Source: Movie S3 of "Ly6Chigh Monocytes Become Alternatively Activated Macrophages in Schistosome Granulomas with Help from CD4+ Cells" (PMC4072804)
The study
The authors infect Cx3cr1-gfp/+ reporter mice with the parasitic worm Schistosoma mansoni, whose eggs lodge in the liver, and use intravital imaging, among other methods, to study monocytes and macrophages around the eggs.

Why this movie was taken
To view GFP+ cells in the liver of a living, anaesthetised mouse 8 weeks after infection. The field holds an egg in the tissue encased in a granuloma and an egg lodged in a blood vessel; the caption does not say which is which by position. Green: CX3CR1-GFP+ cells (mainly monocytes and macrophages). Red: autofluorescence of eggs and tissue. Blue: nuclei (Hoechst 33342, per the methods). Dark areas: vessels, as described for a related figure. White lines: manually drawn tracks of individual cells, added to the images. Single panel; each frame is a maximum projection of a confocal z stack, every 30 s; printed clock 00:00:00 to 00:29:30 (h:min:s). Scale bar 50 µm.

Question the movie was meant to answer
What shapes do the GFP+ cells have, and how do they behave over time, in the different parts of the field around the two eggs?

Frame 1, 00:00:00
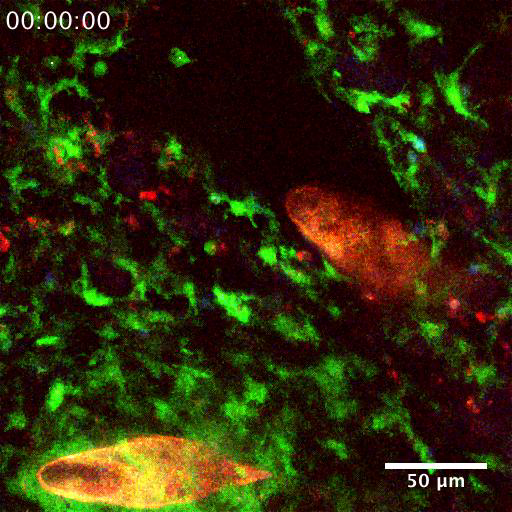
Schistosome eggs that miss the gut are swept by portal blood into the liver, where they jam in small portal vessels and leak antigens. In this infection, recruited monocytes typically leave the blood, become macrophages and, with eosinophils, T cells and fibroblasts, wall the egg off in a granuloma that shields hepatocytes from egg toxins. CX3CR1-GFP marks mainly these monocytes and macrophages; resident Kupffer cells express little CX3CR1 in other work. The movie asks whether such cells behave differently in blood, along vessels and around an egg.

At eight weeks the tissue is already heavily infiltrated. The lower egg is probably the encased one: hazy, crowded GFP+ cells with blurred borders press around its shell, as expected of a packed macrophage layer, although depth scatter could also blur them. The upper egg probably lies in the vessel, since its end projects into the large dark lumen. Along that lumen's edges, GFP+ cells are elongated or branched, some with long processes, suggesting adhesion to the wall or residence just outside it. Compact, rounded cells also occur; one sits apparently within the lumen, and could be an intravascular monocyte. Shape alone cannot establish who is moving; this frame is the baseline.

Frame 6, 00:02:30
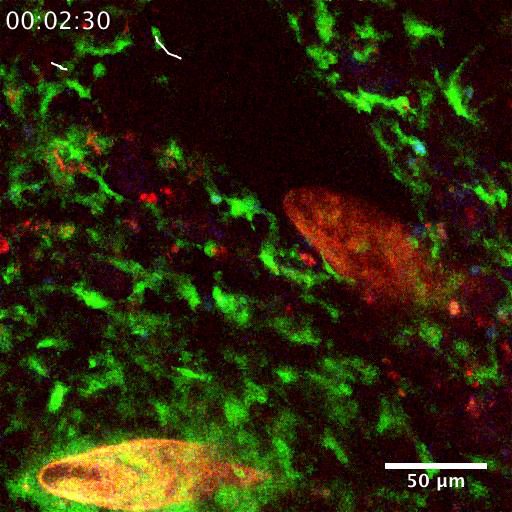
The compact GFP+ cell that appeared to lie in the large vessel is crawling, which fits an intravascular monocyte. Over 2.5 minutes it covers roughly 16 µm, about 6 µm/min, turning partway and narrowing from a rounded to an elongated body. Free blood flow would normally carry it out of view between frames, so it is probably gripping the endothelium and pulling itself along with integrins and actin. CX3CR1-high monocytes patrol vessel walls this way in other tissues. The projection cannot exclude a position just outside the lumen. A second tracked cell, beside the vessel, advances only about 8 µm.

Most branched cells at the vessel edge hold their positions while their processes shift, as expected of anchored macrophages sampling their surroundings. A thin GFP+ cell stays flattened against the vessel-side egg. Around the encased egg, the hazy cells change outline without clear net travel, but slight depth drift could contribute, so their motility remains unresolved.

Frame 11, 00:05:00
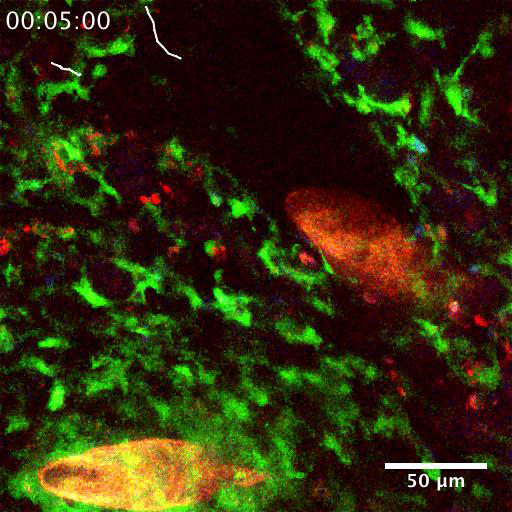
The crawling monocyte keeps its pace, covering roughly 15 µm along the vessel in about two minutes before reaching the field's edge. Its steady 6–7 µm/min on a fairly straight path strengthens the case for adhesive patrolling. A small GFP+ body seen in the lumen near there at 04:30, and in no neighbouring frame, shows the contrast: it is probably a blood-borne cell swept past. The slower cell in the tissue beside the vessel advances another 7 µm or so, about 3 µm/min.

Macrophage-like cells near the vessel hold their places. The long process that one of them has carried from the start appears to meet a second cell: a separate round GFP+ cell lies beside it at 04:30 and sits against its tip at 05:00, so the knob there is probably a visiting monocyte rather than the process swelling. Nearer the encased egg, several compact cells hold their positions, consistent with crowding and adhesion in the granuloma.

Inside the vessel-side egg, autofluorescence redistributes every half minute while the shell stays nearly fixed and the surrounding tissue keeps its pattern. A live miracidium probably shifts within, since larvae in viable mature eggs twitch (PMC3078923), although nothing here labels the larva.

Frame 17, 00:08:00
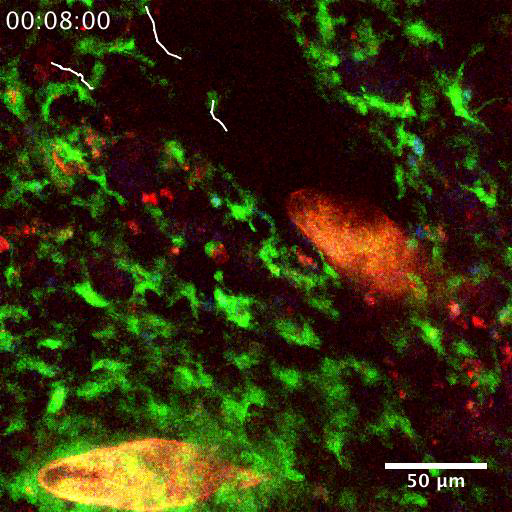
A second apparently intravascular cell, probably another monocyte, now crawls within the large vessel. It emerges as a faint GFP+ body in the lumen about 45 µm from the vessel-side egg, then covers about 17 µm in 2.5 minutes, close to 7 µm/min. It bends partway and ends elongated. Matching the first crawler's pace, it suggests adhesive crawling is a shared behaviour here rather than one cell's oddity. Both head broadly away from the egg, but flow direction is unknown, so this says nothing yet about guidance. It may have just attached from blood or crawled into the imaged depth.

The round cell that sat against the branched cell's process is gone by 05:30, leaving the process thin again, while a bright round cell appears for that one frame at the field's edge about 23 µm away. It could be the same cell, released and carried off. The branched cell keeps its place, and fine processes appear on another side.

The tracked tissue cell holds its slower pace, about 3 µm/min, and comes alongside a round GFP+ cell that has not moved since the start. GFP+ cells between the eggs and near the granuloma change outline but barely relocate. The vessel-side egg's internal pattern changes again, still compatible with a moving larva.

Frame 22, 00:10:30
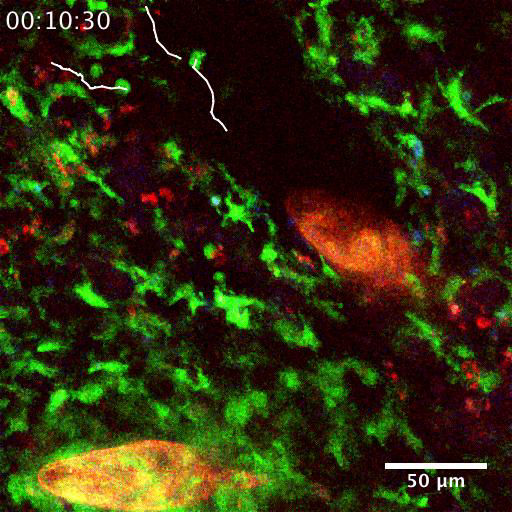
The patrolling-type crawling continues, and the tracked cell beside the vessel now shows that speed is not a fixed trait. It barely advances for the first half minute, pressed against the stationary round GFP+ cell, then separates, rounds up and runs almost straight toward the lumen at about 8 µm/min, more than twice its earlier pace. Earlier notes placed it in tissue; it may instead be a monocyte in a sinusoid or side branch, where release from adhesion or from its neighbour could let it speed up. The round cell it leaves stays where it was. The second intravascular crawler covers about 24 µm, nearly 10 µm/min, and nears the first crawler's starting point, so the two probably share a stretch of wall.

A compact GFP+ cell, about 6–7 µm across, appears over the vessel-side egg, shifts about 6 µm in 30 seconds, then vanishes. It was probably a blood monocyte briefly touching the shell, though the projection cannot prove contact.

The branched macrophage-like cells only rework their processes, and GFP+ cells around the encased egg stay put.

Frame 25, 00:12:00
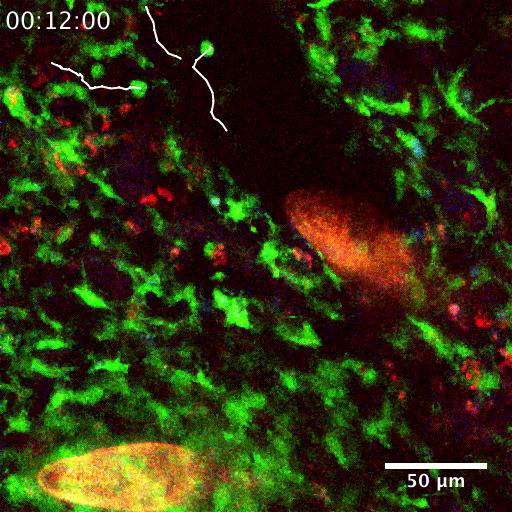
The second intravascular crawler shows that patrolling-type movement is a stop-and-go, steerable process. It turns sharply, covers about 6 µm in the first half minute, then nearly stalls for the last minute as a compact, rounded cell. It probably lost its leading edge and built a new one on another side, then paused on firm adhesions; the pause argues against passive carriage by flow. My earlier guess that the two crawlers share a stretch of wall now looks weaker, because this one veers away from the first cell's route.

The cell beside the vessel keeps heading toward the lumen, rounded, at about 5 µm/min, between its earlier slow and fast paces.

GFP+ cells between the eggs and around the encased egg reshape without relocating. The branched macrophage-like cell near the lumen looks more compact at the end, possibly retracting processes. However, the encased egg's tapered end has faded since the start and the dark area at its other end has filled in, so the imaged layer is slowly drifting in depth and could mimic such retraction. The vessel-side egg's bright contents shift faster than that, between successive frames in which nearby cells look the same, so movement of the larva remains the likelier reading there.

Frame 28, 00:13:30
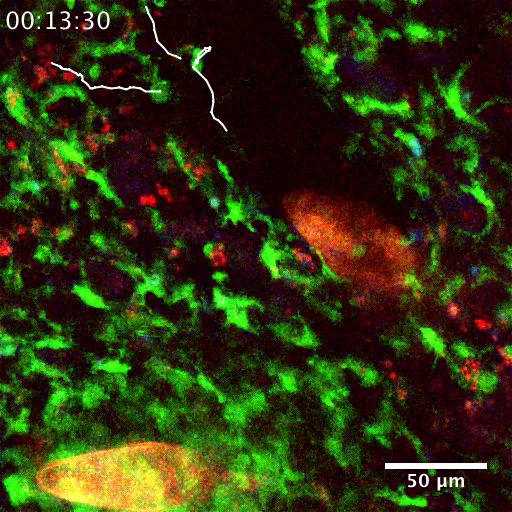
The second intravascular crawler now doubles back: after a brief pause, it retraces about 10 µm in roughly a minute, nearly to its earlier turning point, and lengthens again. The monocyte has probably let its leading edge collapse and rebuilt actin protrusion on the opposite side. Moving both ways along the same short stretch argues strongly against carriage by flow and fits local searching of the wall, although no guiding signal can be identified here.

The cell from beside the vessel covers about 10 µm, near 7 µm/min, and reaches the lumen's margin. It looks irregular there because it overlaps the thin process of a stationary branched cell, perhaps touching it; entry into the lumen is not shown.

Inside the vessel-side egg, the bright material rearranges almost completely from one frame to the next while surrounding cells keep their pattern. That is strong support for a larva moving within the shell rather than a change of depth.

Between the eggs, a stationary macrophage-like cell extends a side process that persists, while the star-shaped cell near the lumen shows distinct arms again, so its earlier compaction was not lasting retraction. Cells around the encased egg still show no clear net travel.

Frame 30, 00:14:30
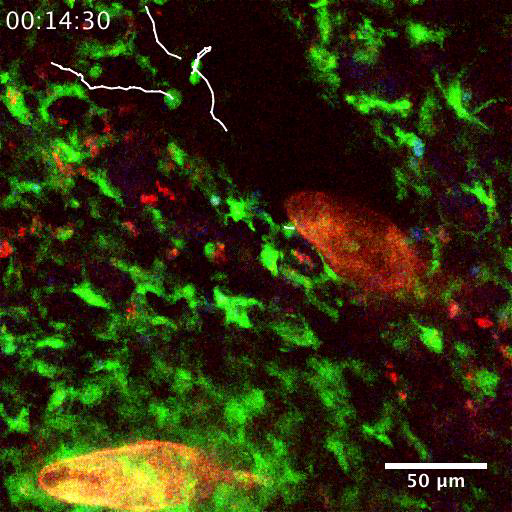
A small, round GFP+ cell, probably a monocyte, now crawls toward the vessel-side egg, the first tracked movement aimed at a shell. It sits between the vessel-edge macrophages and the egg, and covers about 5 µm in the last 30 seconds, as fast as the quickest intravascular crawler. Egg antigens or chemokines from nearby cells could attract it, but so short a path does not show chemotaxis. A dimmer compact GFP+ spot lies over the middle of the same egg and may be another cell on or behind the shell.

The second intravascular crawler passes its old turning point by several micrometres and stretches to about 11 µm with a constriction, suggesting a front pulling ahead of a still-adherent rear. The cell from beside the vessel moves about 7 µm in the minute, pulls clear of the branched cell's process and rounds up sharply at the lumen margin; it may be entering the lumen.

The star-shaped macrophage-like cell fans out fine processes, then looks compact again without relocating. The encased egg's tapered end becomes clearer again, so depth still wavers slightly. The vessel-side egg's contents nevertheless change far more than the tissue around them, which fits a living larva better.

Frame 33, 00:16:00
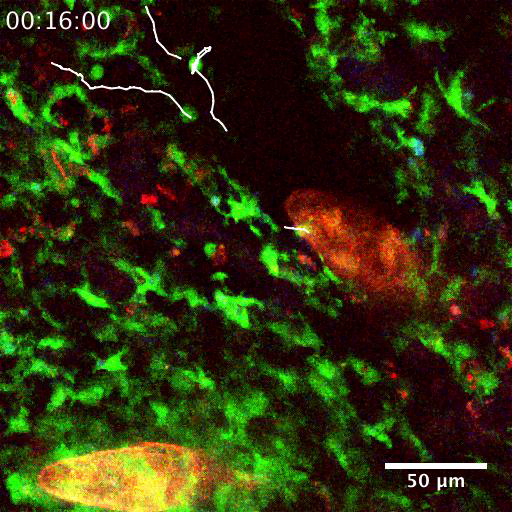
The small round GFP+ cell completes its approach and now overlaps the vessel-side egg's margin. This is probably a monocyte making contact with the shell, though the projection could also stack it above or below. It advances about 7 µm in 1.5 minutes, nearly straight at first, then slower with a slight bend along the egg, as if adhesion or the obstacle were braking it. This fits attraction to the egg, but one short track cannot prove it.

The cell from beside the vessel turns and runs about 13 µm along the lumen margin, roughly 9 µm/min, ending fainter. Following that edge fits crawling on the wall better than crossing it. The second intravascular crawler stays near its turning point and draws its stretched body back into a compact shape, probably releasing one end's adhesions.

Between the eggs, macrophage-like cells still only reshape. The encased egg's tapered end dims a little, a sign of slight depth drift. The other egg's contents split into separate bright patches while its neighbours look unchanged, so larval movement remains the likelier cause there.

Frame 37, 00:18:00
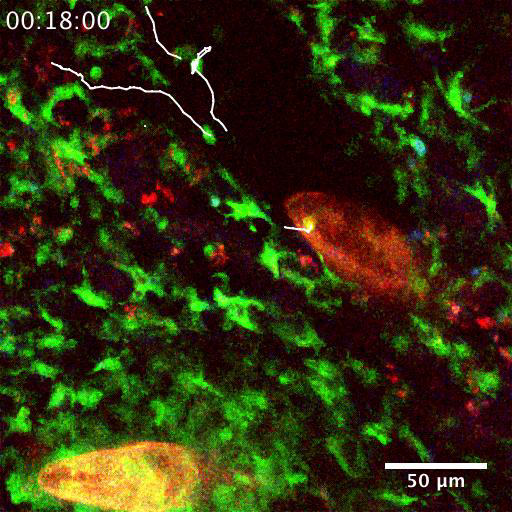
The small monocyte-like cell has stopped at the vessel-side egg. It stays as a compact, brighter GFP+ spot at the egg's margin for the full two minutes, with almost no added track. An earlier GFP+ cell was over this egg for only two frames, so this one is probably held by adhesion to the shell or to material coating it. The projection still cannot prove contact, and nothing here shows harm to the egg.

The cell from beside the vessel keeps following the lumen margin, covering about 13 µm at 6–7 µm/min. It is clearly visible and slightly elongated at the end, so its recent fading was not a departure. The second intravascular crawler stays compact and nearly still, extending its pause; such prolonged holding fits firm adhesion.

Between the eggs, a branched macrophage-like cell opens a gap between its arms without relocating. Cells around the encased egg remain in place, with no resolvable net travel.

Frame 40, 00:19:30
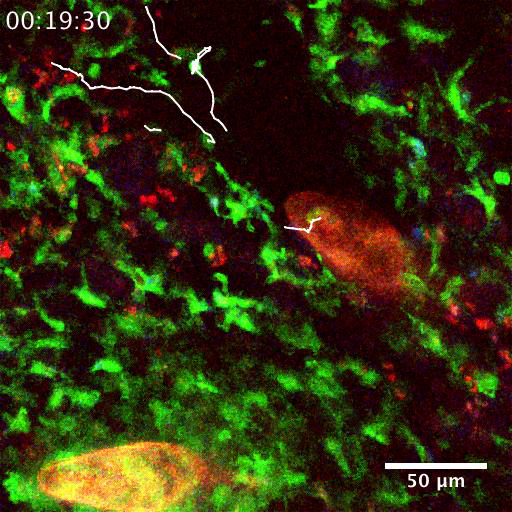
The monocyte-like cell on the vessel-side egg has let go and is crawling again, now inward over the egg's outline. It covers about 10 µm in 1.5 minutes, near 7 µm/min, turning twice. As it goes, its compact bright body becomes fainter and less regular, probably flattening or moving deeper. My earlier reading of it as firmly held now looks too strong: this was a pause, and the shell seems to serve as a surface to crawl over or just beneath, much like the vessel wall.

The cell following the lumen margin advances about 5 µm, then hooks back about 3 µm, so reversal is not peculiar to the second intravascular crawler, which is still parked. A faint, newly tracked cell beside the vessel moves about 9 µm in the same general direction. A round GFP+ cell, probably another monocyte, enters the field beside a branched cell in the tissue across the vessel, about 50 µm from the egg. At 19:30 two small GFP+ bodies lie in the open lumen where none lay 30 seconds before, probably cells passing in the blood.

The star-shaped macrophage-like cell spreads thin arms without relocating, and cells around the encased egg stay put.

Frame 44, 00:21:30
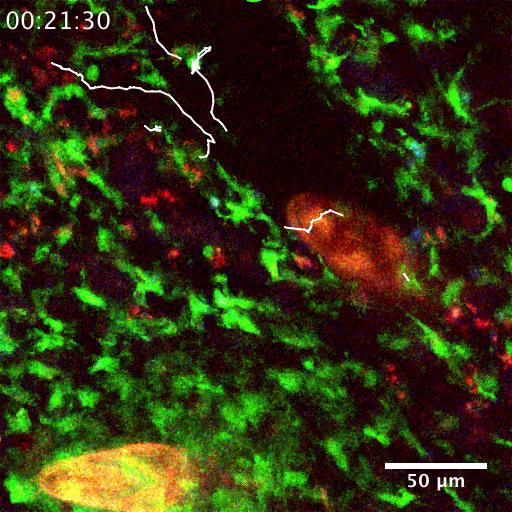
The vessel-side egg continues to serve as a surface for crawling. The monocyte-like cell on it moves slowly at first, about 6 µm in 1.5 minutes, then jumps roughly 6–7 µm in the last 30 seconds, toward the egg's lumen-facing side. Its GFP signal fades until the cell is hard to see, so it is probably flattening against the shell or passing to another depth. At the opposite end of this egg, a second GFP+ cell brightens and its newly tracked tip advances about 4 µm along the egg, perhaps by protrusion rather than whole-cell movement.

The lumen-margin cell resumes after its hook and turns about 10 µm into the adjoining tissue. This could be migration out of the vessel or entry into a side branch, so my wall-crawling interpretation is less secure. The second intravascular crawler remains parked, and the faint tracked cell stalls. Branched cells and those around the encased egg still only reshape, keeping the contrast between mobile and anchored populations.

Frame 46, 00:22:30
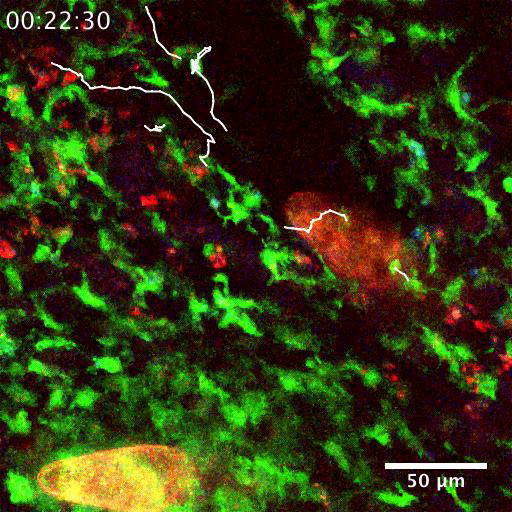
Two monocyte-like cells now occupy the vessel-side egg at once, one near each end. The second is probably crawling onto the egg: its leading part advances about 5 µm in the minute, at an even pace, and gathers into a compact bright GFP+ knob about 6–8 µm long, with a weaker trailing portion behind. My earlier suggestion of protrusion alone therefore looks less likely, although a knobbed process or two separating cells would look similar. The first cell is still there as a dim, rounded spot. It slows to about 1 µm in 30 seconds, then turns and covers 2–3 µm, more in keeping with searching the surface than heading for a fixed target.

The lumen-margin cell pauses, then its track turns and moves about 5 µm along the tissue beside the vessel, where its signal runs into the long arm of the star-shaped macrophage-like cell and is hard to separate. The second intravascular crawler stays parked. Star-shaped cells rework their arms in place. The vessel-side egg's contents rearrange strongly while the encased egg and the tissue barely change, as expected if its larva is moving.

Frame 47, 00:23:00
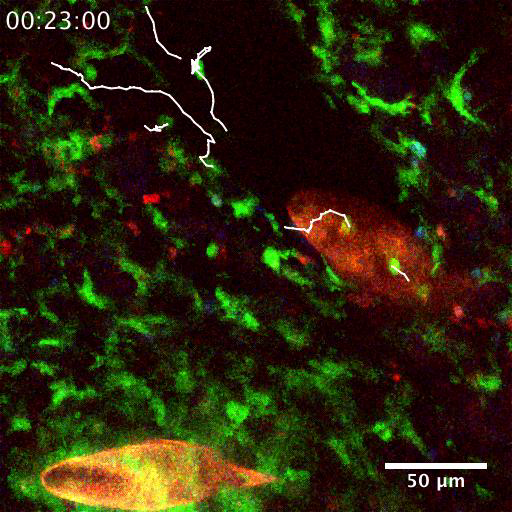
The imaged layer shifts abruptly within this half minute. Branched cells between the eggs lose arms, neighbouring cells thin or vanish, and the encased egg again shows the dark interior and tapered end it had at the start, before slow depth drift hid them. Breathing recurs throughout and disturbed no earlier interval this way, so refocusing or a single tissue displacement is likelier. The taper may be the egg's narrow pole or its spine seen in line, since the spine of this species is lateral (PMC3078923). Such field-wide change in 30 seconds is too coordinated to be macrophages retracting, so shapes around the granuloma cannot be compared with the previous frame.

The monocyte-like cells on the vessel-side egg remain traceable. The first turns and covers about 3 µm, now a clearer GFP+ spot, so its earlier dimming was probably partly a matter of depth. The second barely advances, and its compact body now looks separate from the weaker trailing signal; that makes my single elongated crawler less certain, as two cells may be involved.

The track of the former lumen-margin cell turns about 3 µm, but the cell's identity across the shift is less secure. The second intravascular crawler stays parked and compact, consistent with continued adhesion.

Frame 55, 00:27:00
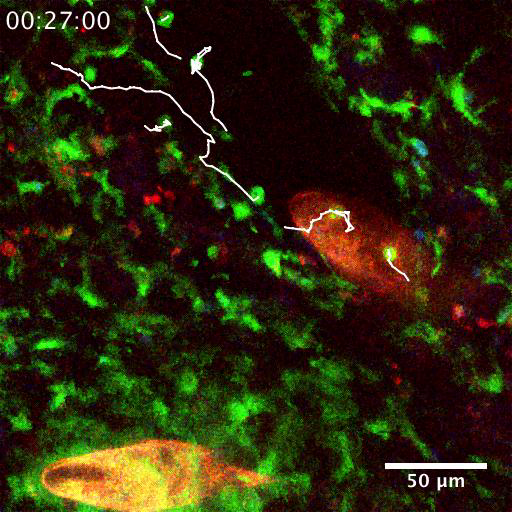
The cell tracked from the lumen margin resumes sustained crawling along the vessel's border. It covers about 26 µm in four minutes, slowly at first and then near 10 µm/min, before a rounded cell sits beside a stationary macrophage-like cell some 15 µm from the vessel-side egg. Its return along this edge weakens my suggestion of migration into deeper tissue; a monocyte on the wall or in a marginal channel fits better. At 25:00, however, a second round GFP+ body already sits on that macrophage and is not distinct a minute later, so the two could have been exchanged. Approaching the egg does not prove attraction.

On that egg, the first cell turns back and nearly rejoins its own earlier path, as expected of local searching. The second advances only about 8 µm and stays round and bright, while the weak signal behind it remains in place; two separate cells, not one elongated crawler, now seem likelier.

Other GFP+ bodies appear for single frames, in the tissue channel beside the vessel at 25:00 and in the lumen at 27:00, probably carried by flow, whereas the second crawler remains parked. The once-faint tracked cell beside the vessel is now clear, round and nearly still. Another round cell appears beside the lumen late on and shifts slightly. In this steadier view, GFP+ cells around the encased egg reshape without net travel.

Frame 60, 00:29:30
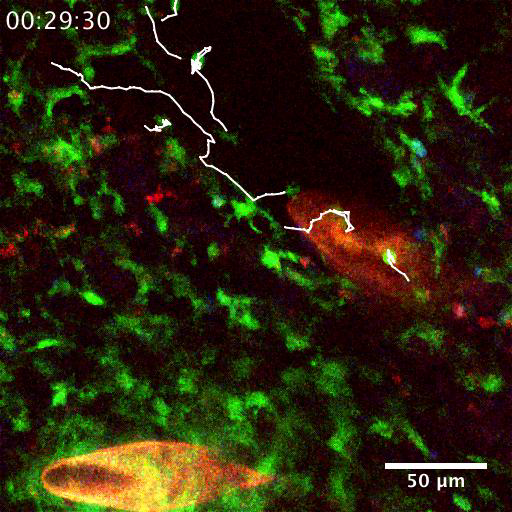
The lumen-margin crawler, probably a monocyte, moves off again and reaches the lumen-facing tip of the vessel-side egg. It covers about 17 µm in 2.5 minutes, near 7 µm/min, leaving the macrophage-like cell and crossing the gap to the egg, then dims as it probably flattens or changes depth. Contact is unproven, but this is another compact cell arriving at this egg, which fits local attraction or simply a shared crawling surface. The late-appearing round cell leaves the field after about 12 µm, while the second intravascular crawler stays parked. On the egg, one cell holds with only a slight backward shift and the other is too dim to follow confidently. Beneath them the egg's contents keep shifting, as expected if the larva is alive.

The macrophage-like cell the crawler left behind shows arms of roughly 10 µm that persist for the last minute, without relocating. The encased egg's neighbours still show no net travel, and that egg's tapered end stays visible, so depth is now fairly steady. Overall, compact cells crawl intermittently in or along the vessel and over its egg, while branched and granuloma-associated cells stay anchored.

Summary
Schistosome eggs trapped in the liver leak antigens, and monocytes and macrophages gather around them. Here the CX3CR1-GFP+ cells show two main behaviours. Compact, probably monocytic cells crawl in or along the large vessel at about 3–10 µm/min, pausing and reversing, as expected of adhesive crawling; monocytes patrol kidney and mesenteric venules at about 9 µm/min (PMC5742122). Other small GFP+ bodies appear for single frames (04:30 and 27:00 in the lumen), probably cells carried by blood. One crawler left the field by about 05:00. A second crawled until about 12:00, doubled back, then stayed parked from about 16:00. A third track runs about 165 µm, more than 100 µm of it along the vessel margin, and reached the vessel-side egg's tip by 29:30; its identity is uncertain near 23:00 and 25:00. A small cell reached that egg at 16:00, paused, and crawled over its outline from 18:00; another compact cell appeared on it from about 21:30. Branched macrophage-like cells reworked their processes but kept their places. Hazy, crowded GFP+ cells around the encased egg showed no clear net travel. The vessel-side egg's contents rearranged throughout while the tissue kept its pattern, probably because its larva is alive. Slow depth drift until 22:30, then an abrupt shift at 23:00, limits shape comparisons.

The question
The movie answers this partly. Rounded to slightly elongated cells move in or along the vessel (00:00–12:00, 16:00–29:30) and over the vessel-side egg (14:30–29:30). Elongated and star-shaped cells at the vessel edge and between the eggs extend and retract processes without relocating (compare 00:00, 10:30 and 29:30). Around the encased egg, cells are crowded, poorly outlined and apparently sessile throughout. Shape alone does not separate the groups: one round cell beside the vessel barely moves all movie. The contrast between mobile and anchored cells is clear, but tracks were drawn only on selected cells, so proportions are unknown. Projection leaves intravascular position and shell contact unproven, and depth shifts and blur could hide slow movement in the granuloma. Which egg is encased is my inference.

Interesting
1. The second vessel crawler shuttled over a short stretch, then parked for over 13 minutes. It may have found locally activated endothelium. The arrest is clear; its cause is a guess. In other vessels, blocking LFA-1 detaches patrolling monocytes (PMC5742122). Label the endothelium and ICAM-1, and test whether blocking LFA-1 releases such cells here.

2. Three tracked compact cells ended on or beside the vessel-side egg, whose larva is probably alive. Egg products or local chemokines may attract them, or the shell may just offer a crawling surface. Confidence in attraction is low. Compare approach angles around live eggs, dead eggs and inert beads of similar size, with a plasma dye to confirm that cells are intravascular.

3. Some small, strongly autofluorescent bodies with little GFP, such as a pair in the tissue beside the vessel, kept roughly their places from 00:00 to 29:30. They could be Kupffer cells holding pigment or lipofuscin, or eosinophils. Confidence in identity is very low. Spectral imaging with F4/80, Clec4F and Siglec-F staining would distinguish them.

